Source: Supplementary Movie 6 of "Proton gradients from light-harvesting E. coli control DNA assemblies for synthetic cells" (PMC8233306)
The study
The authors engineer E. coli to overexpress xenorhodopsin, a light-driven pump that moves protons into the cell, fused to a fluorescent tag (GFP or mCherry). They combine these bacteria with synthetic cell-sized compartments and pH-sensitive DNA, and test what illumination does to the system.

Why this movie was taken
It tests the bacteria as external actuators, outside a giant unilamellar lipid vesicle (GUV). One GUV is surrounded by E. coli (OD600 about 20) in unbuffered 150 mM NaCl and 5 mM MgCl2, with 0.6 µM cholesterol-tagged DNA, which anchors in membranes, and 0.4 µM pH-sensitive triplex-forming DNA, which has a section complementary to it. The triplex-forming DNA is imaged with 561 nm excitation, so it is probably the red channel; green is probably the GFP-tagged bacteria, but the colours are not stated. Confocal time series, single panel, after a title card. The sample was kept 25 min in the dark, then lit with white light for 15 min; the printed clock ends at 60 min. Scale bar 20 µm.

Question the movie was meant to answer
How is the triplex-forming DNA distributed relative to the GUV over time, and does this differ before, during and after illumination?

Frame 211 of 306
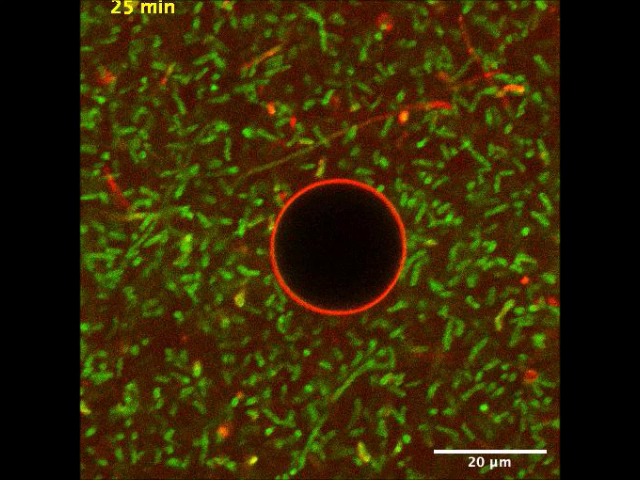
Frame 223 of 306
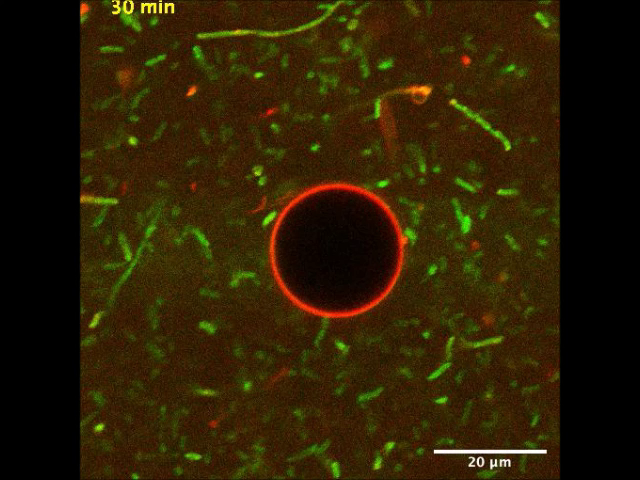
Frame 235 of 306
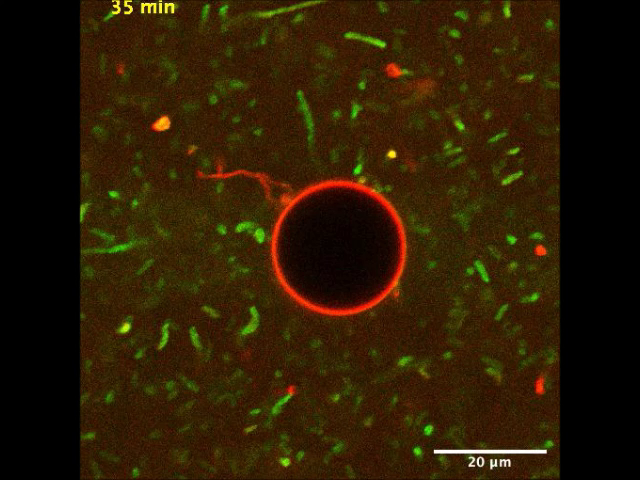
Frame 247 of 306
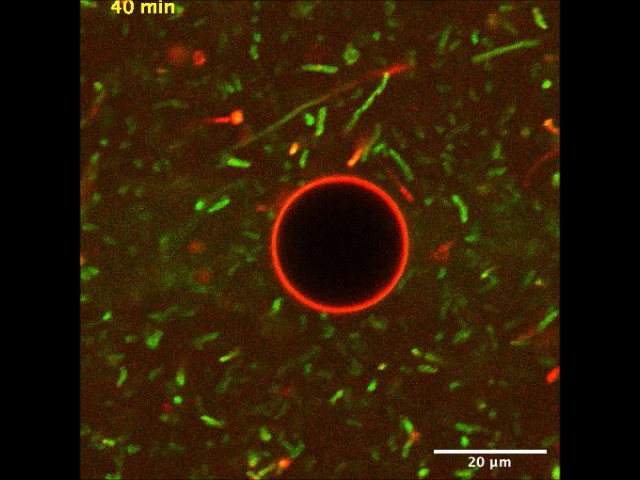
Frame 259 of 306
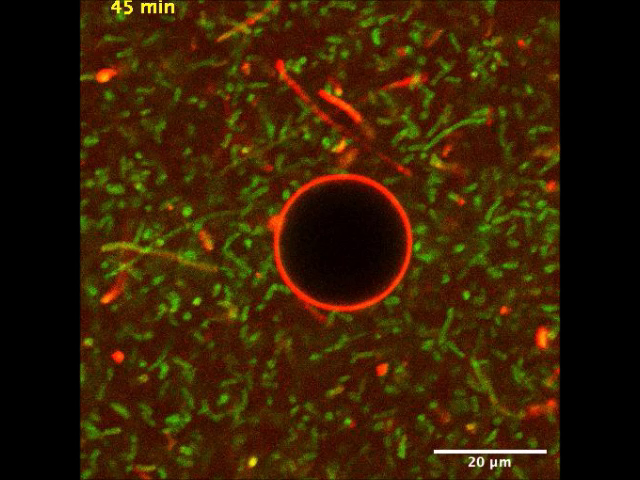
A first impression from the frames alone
DNA docking steps up with light and then stays: a latch rather than a reversible switch. Seen: the rim signal rises about 40% between the 25 and 35 min images, levels off by 40 min, and loses only about 4% over the following 20 min of scheduled dark. At 45-60 min, cell density, medium signal and vesicle diameter are near their dark values, so focus or gain cannot easily explain the retained gain. Established: acid favours C-G.C+ triplex folding. Inference: light-driven proton uptake frees strands to dock, and the membrane duplex then blocks refolding, so the GUV would remember a past light pulse. A medium that stays alkaline is the main alternative.

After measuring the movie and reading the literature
DNA docked by light stays after dark
A light pulse makes bacteria raise the pH so that DNA strands dock on a lipid vesicle, and most strands stay docked after the light goes off, which the authors already report as pH hysteresis.

Bacteria carrying an inward light-driven proton pump make their surroundings more alkaline in light. A DNA strand that folds as a triplex at low pH then docks on complementary anchors in a vesicle membrane. The first reader saw docking rise with light and persist, and proposed a latch. Both parts hold, but both are already in the paper.

What is missing comes first: pH was not measured beside this vesicle, and there is no unlit or non-pumping control for rim intensity. The unlit control in Supplementary Fig. 26 reports shape only.

In this one vesicle, rim signal drifts up 14% in 25 dark minutes, climbs 49% from 25 to 35 min, and at 60 min is still 39% above the 25 min image; 45-60 min is flat within 1%. About a third of ring pixels are near the display maximum from 40 min, so small losses could be hidden, though unclipped flanks and width also stay raised. The 30-40 min images show fewer cells and a dimmer medium, so those kinetics are unsafe. At 45-60 min cell count, medium and radius are near dark values while the rim is not.

In Movie 7, one origami-coated vesicle doubles its rim signal in the first light period, loses about 9% of the gain in the dark, and rises again with the second. In Movie 3, rim-to-interior ratio rose in 25 of 26 droplets and 24 of those 25 kept it; however, absolute droplet rim signal fell throughout, so that result rests on the ratio.

The pH signal reverses in the dark in 3 of 3 pyranine cycles. After 20 min of light the electrode reading falls within minutes to slightly below its start. Persistent alkalinity is therefore unlikely, though not excluded here.

The authors draw the same conclusion in the text. Supplementary Fig. 24c plots this experiment for 15 vesicles: a step, then nearly flat to 85 min. Supplementary Fig. 12 shows, at pH 6.5, a ratio of about 3 going up and 13 going down. Two of their plots qualify 'stays': origami loses about a third of its gain in the dark (Fig. 5b, n=11), and at pH 6 the downward curve has partly fallen. Slow release and a shifted equilibrium are not separated. Droplet DNA is released by strong acid. The nearest other paper I opened uses a similar switch in droplets (PMC8053122).

The retention is seen; its molecular cause is inferred. The finding is real, correctly interpreted and already reported. One note for readers: the Movie 6 caption points to main Fig. 4e, which shows circularity; the plot is Supplementary Fig. 24c.

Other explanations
1. Medium stays alkaline. Against: sister samples at the same OD return in about 10 min, even after 20 min of light. For: stirred electrode samples differ from an unstirred chamber with settled cells; no pH reading in this GUV sample. About 6%.
2. Slow release kinetics rather than a shifted equilibrium: 20 dark minutes may be too short. The authors say full origami detachment took hours; Supplementary Fig. 24c is flat to 85 min and Supplementary Fig. 12 may itself not be at equilibrium. This is a reading of what hysteresis means and is not separated by any data I saw; about 5% as a true alternative to the authors' wording.
3. Focus, gain or cell shading. Against: at 45-60 min cell count, medium red and radius are near dark values. Under 2% for the retained gain; likely contributes at 30-40 min.
4. Clipped display fakes the plateau. Clipping is real, but flanks are flat, Movie 7 is unsaturated and the n=15 plot is flat. About 1%.
5. Light-independent drift: real (about 14%) but too slow for the step.

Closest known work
PMC8233306 (source; opened): same step, same retention, same explanation; nothing is left as new. PMC8053122 (passages opened): the same type of triplex strand and cholesterol handle in droplets, pH-driven attachment and detachment, fluorophore-dependent turning point; differs in having no E. coli and no GUV, and the passages I read describe no memory of a light pulse. PMC13051421 (word search only): surface-immobilised triplex switch; no match for hysteresis or irreversible. PMC10450806 (abstract seen in search, not opened): pH-triggered triplex-guided displacement of duplexes.

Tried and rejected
Clipping, focus and medium brightness as causes of the retained gain. Persistent alkalinity, from sister samples only. Drift alone. A clipped Gaussian fit did not recover true rim height, because width and soft saturation trade off, so I used areas and flanks. A first droplet measurement placed circles badly late in Movie 3 and covered 15 droplets; it was replaced by per-droplet tracking of 26.

